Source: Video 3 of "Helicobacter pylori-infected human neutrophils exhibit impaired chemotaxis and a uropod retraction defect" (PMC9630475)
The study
The authors isolate neutrophils (PMNs) from the blood of healthy adults, keep them uninfected or infect them with live H. pylori, and compare how they behave in chemoattractant gradients, using live imaging and fixed-cell microscopy.

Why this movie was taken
By file name and supplement list it shows PMNs with no infection or drug listed, 8 hours after isolation, as the control for infected cells at the same time; no label in the frames confirms this. It was made in an EZ-TAXIScan chamber. Cells are loaded in the top chamber and 1 µl of 1 µM fMLF, a chemoattractant, is injected into the bottom chamber, so the gradient rises toward the bottom. Single panel, transmitted-light view; no fluorescent marker is described. Recording is stated as 3 images per minute (about 20 s apart) for 60 min; 181 frames fit this. No printed clock or scale bar.

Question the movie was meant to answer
How do these cells move and what shapes do they take over an hour in the fMLF gradient?

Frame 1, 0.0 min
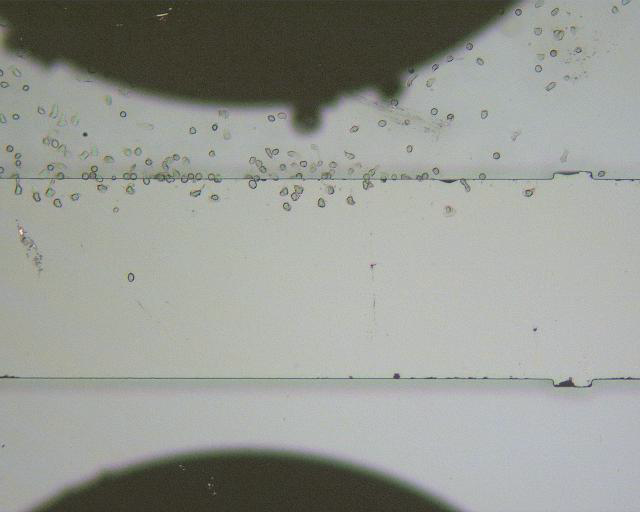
These are human blood neutrophils, short-lived cells built to crawl quickly toward bacterial products, here apparently the uninfected controls about 8 hours after isolation. They sit in the loading well and along the lip of a shallow terrace that they must cross to reach the fMLF source on the far side. fMLF mimics the formylated peptides that bacteria release. From other work, it binds the G-protein-coupled receptor FPR1, and Gi signalling then drives Rac- and Arp2/3-dependent actin assembly at the up-gradient side, while RhoA and myosin II contract the rear. A round cell thereby becomes a polarized one with a broad front and a narrow tail, or uropod. The movie asks whether cells this long out of the blood still polarize, hold a direction and keep moving.

At the start most cells are compact and round, with no clear front or back, and they crowd at the lip. The population is not uniformly at rest, though: a row of cells already lies just inside the terrace, some angular or elongated, which suggests early polarization, although loading flow could also have carried them there. One rounded cell lies well ahead, and the rest of the terrace is nearly empty. A single frame cannot show who is migrating, or how far the gradient has formed.

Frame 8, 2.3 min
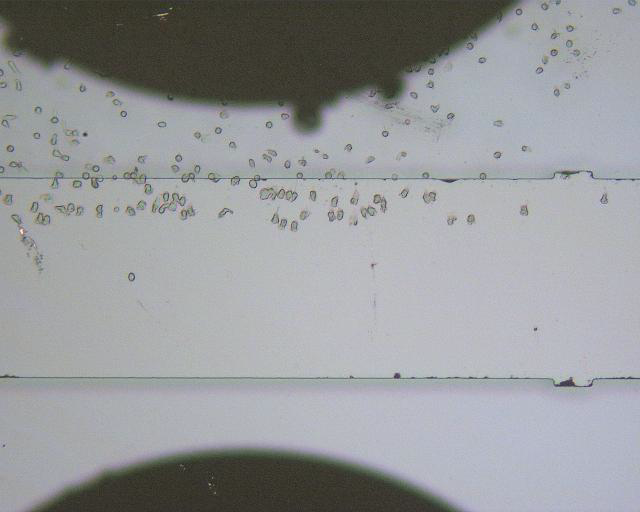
The neutrophils are now crawling up the fMLF gradient: much of the row at the lip has moved onto the terrace, and the cells already inside have advanced further, forming a loose band. Cells that left the lip have covered about a tenth of the terrace in 2.3 min, the quickest about a sixth. The lone round cell ahead stays in place, and so does a round cell at the lip while its neighbours move past. That argues against bulk flow and makes active crawling the better reading for the early row too.

Many moving cells have become angular or elongated, and a few show a broad front toward the source with a tapered rear, consistent with actin-driven protrusion in front and myosin contraction behind. Others lie crosswise, so alignment is incomplete. The near-simultaneous departure probably means that a usable gradient already reaches the lip. Many cells in the well remain round; they may sense less fMLF or be less responsive.

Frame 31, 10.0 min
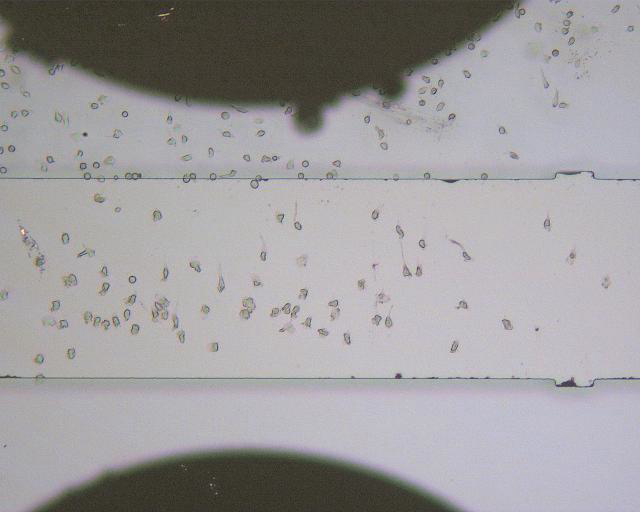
The neutrophils sustain directed migration: the band advances steadily from just inside the lip to about two-thirds of the way across the terrace, and one leading cell reaches the far edge. At roughly 7% of the terrace per minute, this would be near 19 µm/min if the chamber has its usual 260 µm terrace. The band spreads as it moves, so cells differ in speed, and only a thin stream of followers enters behind it. The lone round cell stays put while the band passes it, further evidence against flow.

Several cells now trail long, thin tails back toward the lip. One with a rounded body, tailed since 3.7 min, creeps forward far more slowly than its neighbours, so its rear apparently fails to detach. In other neutrophil studies, weak RhoA–myosin II contraction or persistent integrin adhesion produces such tails; either could act here. Most cells still have short rears and keep pace, so front protrusion and gradient sensing are largely intact.

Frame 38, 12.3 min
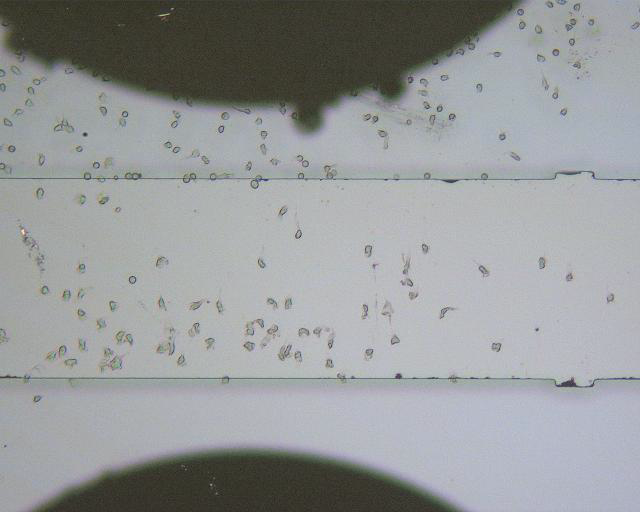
The neutrophils are still reading the fMLF gradient, and the leading ones finish the crossing: the band keeps its earlier pace, with its front now close to the far edge, where several cells arrive and one passes beyond. The leaders do not slow visibly as they near the source, so rising receptor occupancy and FPR1 desensitization have not yet stopped them steering.

The rear defect remains confined to some cells. Two round-bodied, tailed cells in the near half advance only a few percent of the terrace, while unhindered neighbours cover about 15%. Another tailed cell keeps crawling at nearly normal speed, stretching and then shortening, so a tail slows a cell only if its rear fails to let go.

Steering also varies: one elongated cell drifts mostly sideways. Leading cells travel partly in loose clumps, perhaps through contact or LTB4 relay, though crowding alone could explain this. Only a few followers enter, and round cells at the lip stay put, apparently unresponsive or stuck.

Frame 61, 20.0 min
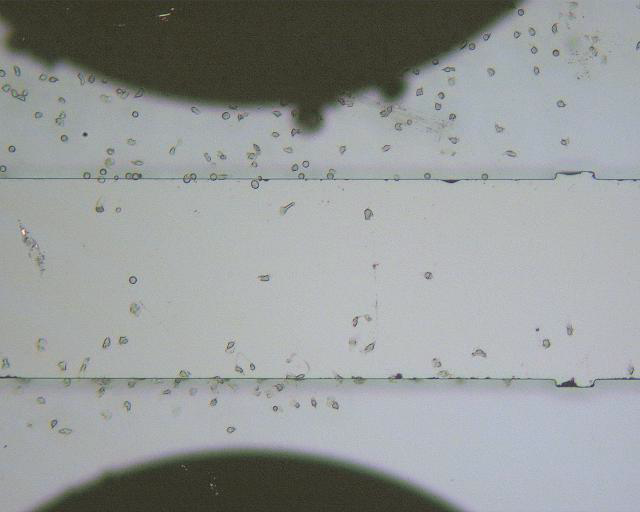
The main wave of neutrophils has now climbed to the top of the gradient, leaving the terrace sparsely occupied and cells gathered along and beyond the far edge. Their advance slows there: the first cell across moves only about a third as fast in the well as the band did on the terrace. The gradient is probably flatter in the deeper well; FPR1 saturation or desensitization, or loss of confinement, could add to this.

Rear retraction emerges as reversible. One tailed cell stretches further, loses its tail by 15.0 min with a slight recoil, then crosses about a fifth of the terrace in 5 min. Its neighbour shifts back and forth with little net progress. Nearer the source, a cell and a small round body travel joined by a long strand, possibly a membrane tether or an undivided rear.

A late follower leaves the lip and covers about a sixth of the terrace in 1.3 min, so guidance persists there. The immobile round cells therefore probably lack responsiveness or are stuck, rather than lacking signal.

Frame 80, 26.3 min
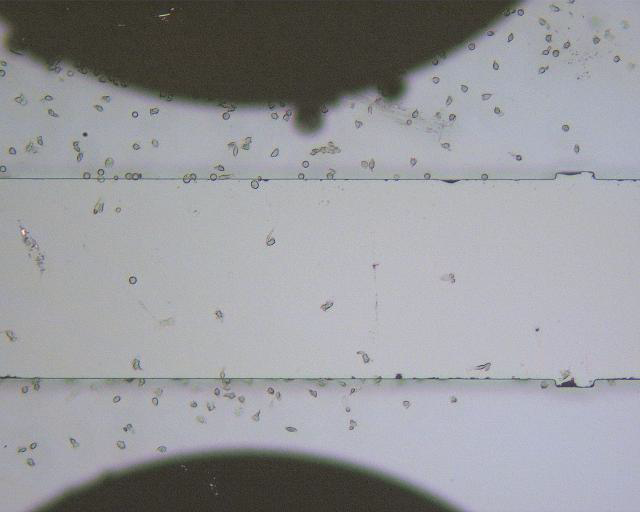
Directed migration is weakening on the terrace: the remaining neutrophils still crawl, but less of their movement points up the gradient. The late follower first advances about 11% of the terrace per minute, then roughly 4–6% while veering sideways. A second cell moves at least as far sideways as forward, and a third, flattened into a thin sheet, edges sideways with almost no gain. Actin protrusion thus continues while steering falters. The fMLF gradient may be flattening, or FPR1 may be desensitizing; late cells may also simply be poorer migrators.

The tailed cell beyond the lip nearly stalls after 23.3 min with its rear extended again. At the far edge, by contrast, a cell stretched around 24 min draws its rear in by 26.3 min, so release remains possible. Past that edge, neutrophils spread deeper into the source well.

In the loading well, many cells are elongated and shift position, yet none visibly enters the terrace. The earlier inference of persisting guidance at the lip therefore looks less secure.

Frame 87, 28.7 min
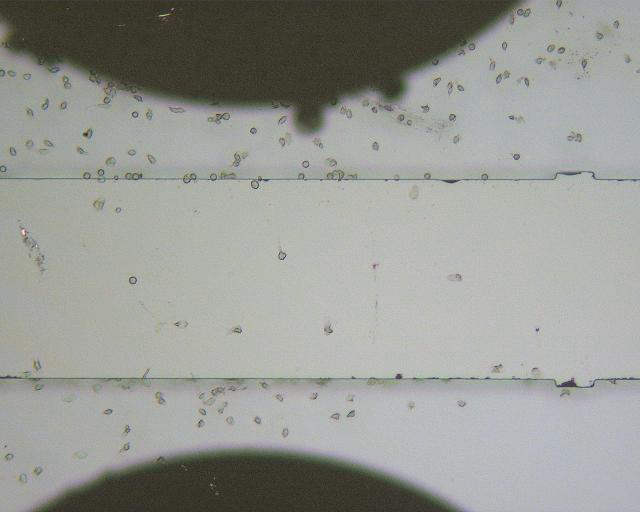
The remaining neutrophils keep crawling toward the source, with a shared sideways bias. Most of those on the terrace shift to the same side, while the immobile round cells stay put. This tempers my reading of simple steering failure: the fMLF field may have tilted, although weak drift of loosely attached cells is possible. One cell that began crosswise turns toward the source and gains about 12% of the terrace in 2.3 min, so up-gradient sensing persists, at below the early pace.

The cells also rebuild their polarity. The flattened one stretches sideways, gathers its body at the leading end and draws in most of its thin sheet, probably by rear myosin contraction. The stalled tailed cell resumes slow progress, about 3% per minute, as its broad tail thins to a thread behind a rounded body. That suggests partial release, not yet clean detachment.

A pale, spread neutrophil enters the terrace from the lip around 28 min and edges inward. Recruitment has therefore slowed rather than ended, though one entry is weak evidence for guidance there.

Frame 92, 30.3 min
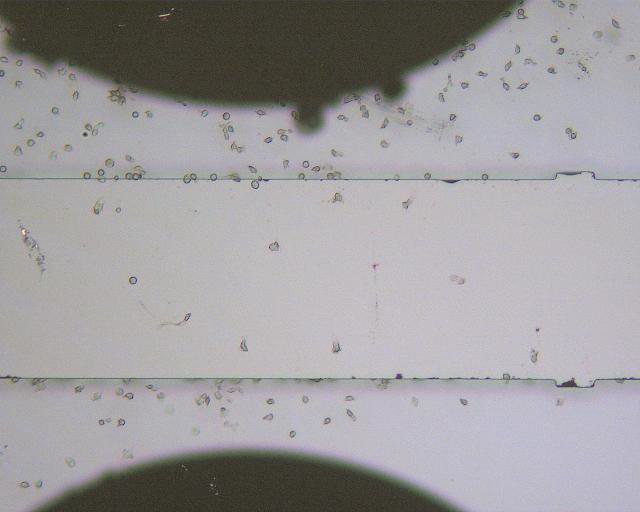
The remaining neutrophils now diverge in direction, even between close neighbours. Two polarized cells keep climbing toward the source at about 5% of the terrace per minute, with tapered rears. At the far edge, one cell reaches the brink while its neighbour extends the other way and crawls back about 8% toward the lip. The thin-tailed cell that had drifted sideways also edges lipward, so polarity can reverse. The fMLF gradient may be shallow near the source, or FPR1 saturated there, leaving internal polarity or neighbours' signals to choose the front. Lateral shifts now differ between cells, weakening my idea of a tilted field or drift.

The stalled tailed cell did not free its rear, contrary to my guess of partial release: within about 40 s its body transfers back to the tail's attachment and rounds up, losing about 5%. Its front probably detached under tension.

At the lip, the pale spread cell compacts and advances, and another neutrophil enters, so recruitment continues at a trickle.

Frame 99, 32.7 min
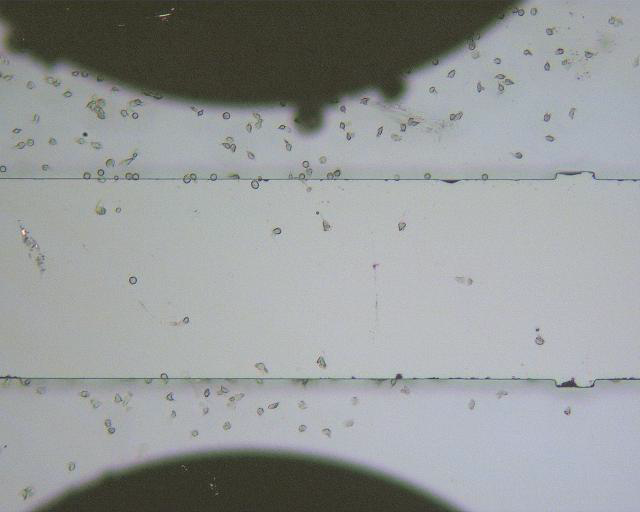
The two recent entrants still climb the fMLF gradient, so cells near the lip can sense direction, though they gain only about 5–6% of the terrace per minute. Both stretch lengthwise and then draw up their rears. One leaves a small dark body where its tail lay, still joined to it by a faint strand, probably a knob of rear membrane that stays adherent while myosin pulls the rest forward.

Farther in, direction remains mixed. Two cells near the far edge gain about 7–11% while veering toward each other. The cell that had turned back there continues lipward by another 8% and rounds up. The formerly tailed cell, already pulled back to its attachment, also moves about 8% lipward. My snapped-front explanation cannot account for that continued movement, which suggests active crawling with reversed polarity; the cause remains open.

The thin-tailed cell rounds up and shortens its tail with almost no displacement, so its rear contracts without productive protrusion in front.

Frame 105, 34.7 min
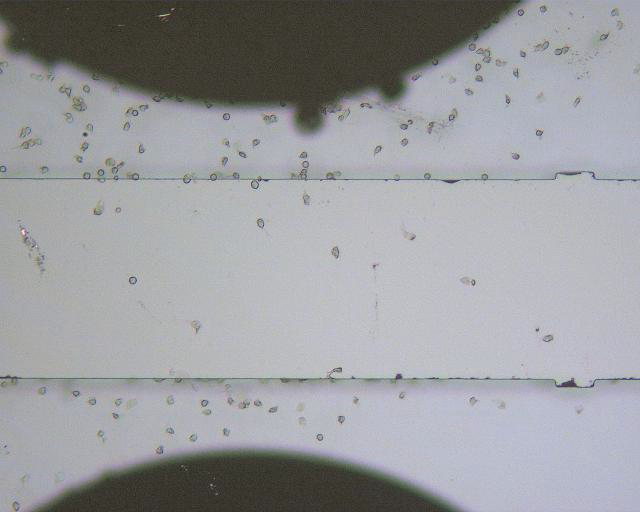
The neutrophils near the lip still sense fMLF, and rear release now largely sets their progress. One of the two entrants gains about 13% of the terrace in 2 min, close to the early pace, after briefly broadening crosswise. The small dark body behind it is drawn up to the cell within about a minute and disappears, so that tethered rear is retrieved rather than lost. The other entrant gains only about 5% as its tail lengthens and then bends, consistent with an adherent rear. Another neutrophil crosses the lip around 33.3 min and moves inward.

The formerly tailed cell turns mainly sideways while edging further lipward and elongates again, supporting active crawling with redirected polarity. The thin-tailed cell draws in most of its tail and shifts modestly, so its contraction now brings some displacement.

At the far edge, one neutrophil crosses, but its neighbour arrives and slides along the brink, perhaps guided by the step or by weak directional cues there.

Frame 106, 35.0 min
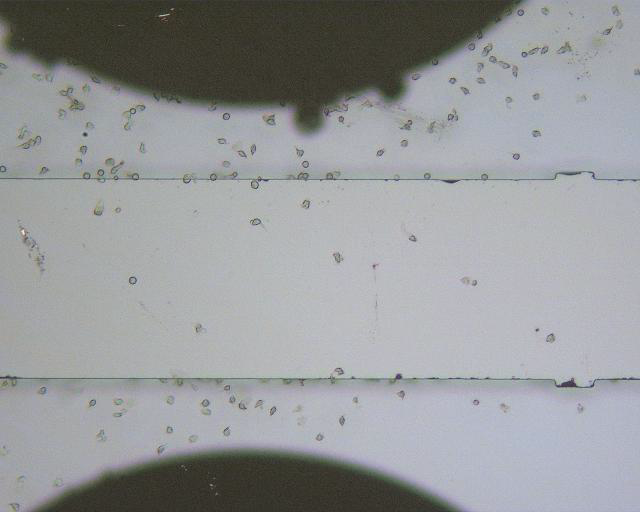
The neutrophils nearest the lip still crawl up the fMLF gradient, with their steps and shape changes over these 20 s consistent with repeated protrusion and rear contraction. The faster of the two earlier entrants gains about 3% of the terrace, roughly its recent pace, while its outline becomes more irregular. The newest entrant gains about 2–3% as its elongated body gathers up. The slower one draws its broad pale sheet into a compact body and advances a little less, but a thin tail remains, so rear contraction probably continues before full detachment.

Nearby, the cell crawling sideways, probably the formerly tailed one, shifts further the same way with a short tail now trailing behind it. That supports redirected polarity rather than passive recoil. At the far edge, the neutrophil that slid along the brink rounds up almost in place, so its contraction yields no crossing yet. No new cell visibly enters the terrace.

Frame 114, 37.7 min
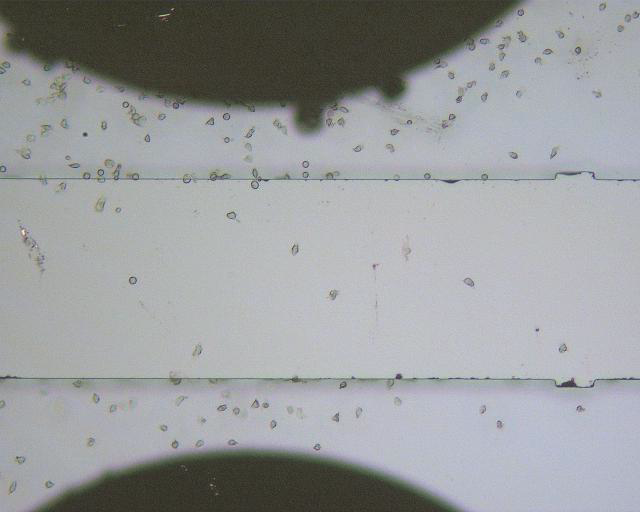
The neutrophils on the terrace still read fMLF, and differences between individual cells now look more important than a lost gradient. Around 36.3 min the newest entrant and the sideways crawler lie at the same distance from the source, yet the entrant climbs about 23% of the terrace over the interval, speeding up toward the end. The other moves sideways and slightly lipward with a tail trailing behind. At similar depth they probably meet similar fMLF, so the wanderer's internal polarity or receptor sensitivity is the likelier fault. This weakens my flat-gradient explanation, at least here.

The faster earlier entrant gains about 18%, then slows and veers. The slower one stretches lengthwise into a pale sheet but gains only about 5%, so its front extends while its rear lags. Mid-terrace, a two-part cell draws together without net advance, suggesting contraction alone.

The cell that had rounded up at the far edge crosses near 36 min. Another neutrophil enters from the lip after 37 min, continuing the trickle, while the round cells stay fixed.

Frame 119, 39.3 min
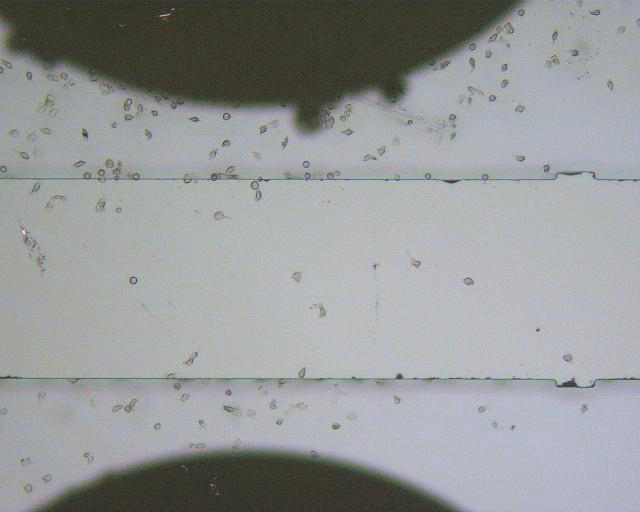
The neutrophils still climb the fMLF gradient, and a few more now enter from the lip. One crawls around a stationary round cell there: it presses against it from 38.3 min and emerges on the source side by 39.3 min, leaving the round cell in place. Its shape changes fit active crawling around an obstacle and further argue against flow. Two others move inward well away from it along the lip; one spreads into a broad, curved arch and gains roughly 7% of the terrace.

The newest entrant from the earlier notes gains about 13%, while the wanderer slides sideways with no up-gradient gain and a tail behind it, consistent with a cell-specific steering fault. The faster earlier entrant gains about 8% but veers and becomes irregular, perhaps from competing protrusions. The slower one gathers its body forward by 38.0 min, then turns sideways with a pale rear still attached, so contraction precedes full release.

At the far edge, a neutrophil protrudes back onto the terrace, suggesting weak directional cues there.

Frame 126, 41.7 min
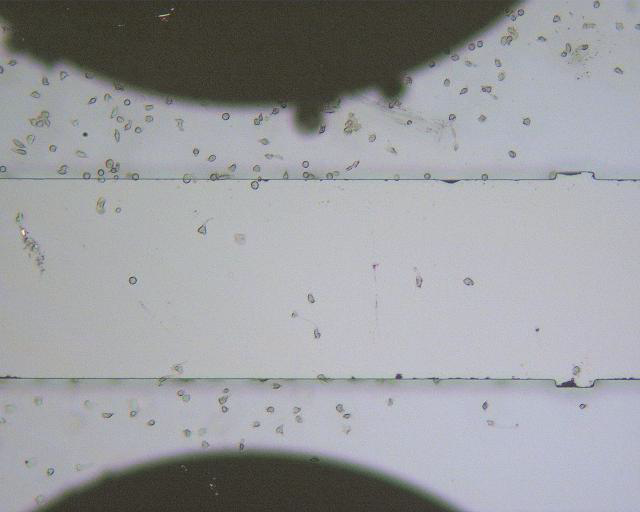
The neutrophils still turn toward fMLF, and the wanderer now does so too. It slides sideways until about 41 min, its tail stretched behind, then swings its front toward the source, ending about 7% of the terrace further on. Its steering fault, which I took to be intrinsic, is therefore at least partly reversible. The cell that squeezed around the round one gains about 22%, near 9% per minute, so guidance close to the lip remains strong. The slower entrant also turns up-gradient and gains about 9%, still trailing a thin rear.

Deeper in, the irregular earlier entrant pulls into two parts by 39.7 min. The larger advances about 12%, while a small rear body moves sideways on a lengthening thread. A stuck rear would stay put, so this may be a fragment with its own motile cortex, as described for neutrophil cytoplasts; a small tethered cell is also possible.

At the far edge, one cell slides along the brink, and the one that had protruded lipward moves back to the edge. No new entry is evident.

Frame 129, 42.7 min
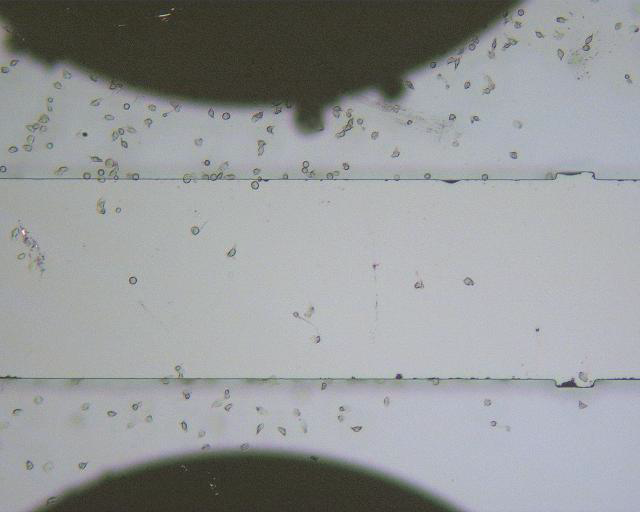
The neutrophils still move up the fMLF gradient, with progress set largely by how well front and rear work together. The cell that probably squeezed past the round one changes from a pale, spread sheet into a compact, tapered body and gains about 7% of the terrace in one minute. Another gains about 6% deeper in, so guidance persists at both depths. A tailed cell at similar depth to the first rounds up and shifts mainly sideways, its rear shortening without up-gradient gain.

The two-part cell's larger end advances about 3%, then stalls and rounds up, while the small body barely moves. The strand between them curves rather than being pulled straight, so it probably sticks to the surface along its length and holds the cell back. That weakens my idea of a self-propelled fragment.

In the source well, another cell's small tethered body draws in to roughly half its distance, fastest at first, while the main body hardly moves. Tether tension or rear contraction is probably retrieving it. No new neutrophil visibly enters from the lip.

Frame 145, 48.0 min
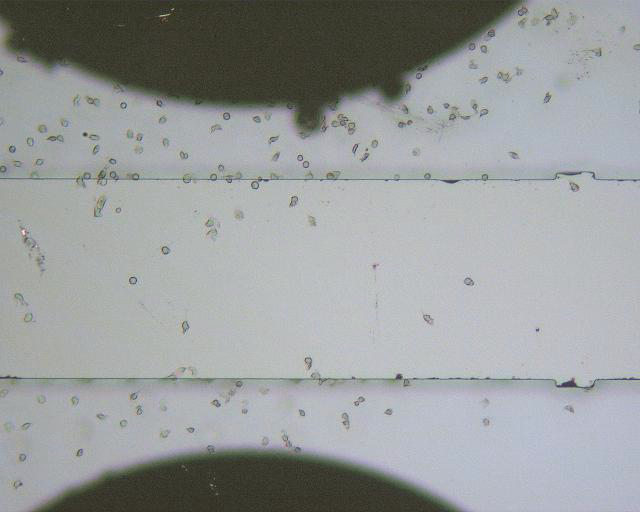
The neutrophils renew their recruitment: after a lull, at least five cross the lip and advance onto the terrace from about 45 min, so recruitment is no longer just a trickle. One gains about 15% of the terrace between 46.3 and 48.0 min, at least the early speed, so cells 48 min into the assay can still read fMLF near the lip. Entry in small groups could reflect LTB4 relay, or simply crowding and chance arrival. Another cell stretches across the lip at 47.0 min but is not on the terrace a minute later, apparently withdrawing its protrusion.

Farther in, one cell climbs about 37% while veering sideways. A tailed neutrophil stretches into a long, thin shape around 45 min, then compacts after gaining only 17%, consistent with slow rear release. The sideways-moving tailed cell gains about 10% and rounds up.

The two-part cell stays about four-fifths of the way across while a neighbour passes it. Between 44.7 and 46.0 min its small body is drawn along the thickening strand into the larger one, which then gains about 12% by 48.0 min. Retrieving its rear thus precedes renewed advance, which fits a tethered rear better than a self-propelled fragment.

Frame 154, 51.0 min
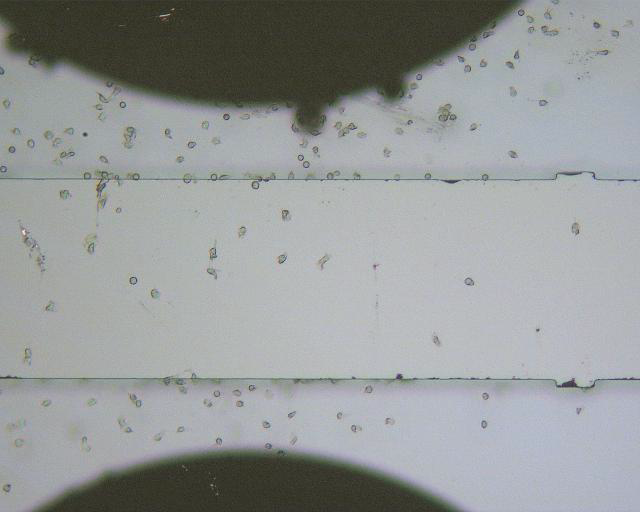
The neutrophils sustain the renewed wave and climb fMLF together again, most of them gaining about 15–30% of the terrace in 3 min. A newcomer that crosses the lip around 49.5 min makes about 10% per minute, so responsiveness persists in late recruits. Rounding also proves temporary: a mobile round cell, probably the former sideways crawler, elongates by 49.3 min and gains about 21%, passing the still-fixed round one.

Near the lip, several cells advance in file, and by 50.7 min a thin strand trails the leaders, probably stretched rear membrane. Another pair travels the same way. Followers may use contact, deposited membrane or LTB4, though a shared entry point could suffice. Steering still differs locally: of two neighbours, one gains about 19% while the other mainly slides sideways.

Two leading cells cross into the source well. In the loading well, neutrophils gather into a tight clump by about 50 min, perhaps through mutual adhesion or local signals that compete with fMLF.

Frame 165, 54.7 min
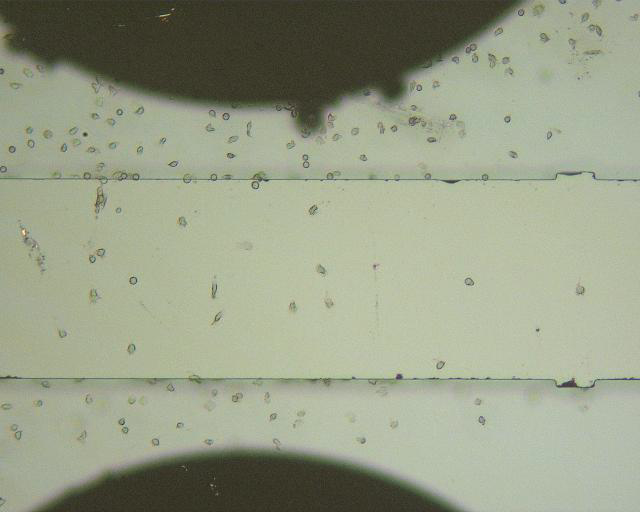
The neutrophils keep climbing fMLF at close to their early pace: most of those already on the terrace gain about 20–30% of its width in 3.7 min. Two cells crossing the lip around 53.3 min cover about 12% per minute, so the gradient near the lip is still readable and late recruits can move fast.

Adhesion and contraction now separate good movers from poor ones. One compact cell flattens by 52.3 min into a very pale, thin sheet and gains only about 7%; spreading probably outruns rear contraction there.

The file near the lip is not advancing together as I described: its rear cells remain clumped. One of them is a spread neutrophil that has shifted its shape just inside the lip since about 8 min with hardly any progress, so it is anchored, not newly arrived. Ahead of it, a rounded body beside the strand stalls while the leader gains about 25%, so the strand may hold it back. Another cell veers toward this track, possibly guided by contact, deposited membrane or LTB4.

In the loading well, the tight clump loosens by 54 min, so its cells' adhesion or attraction was temporary.

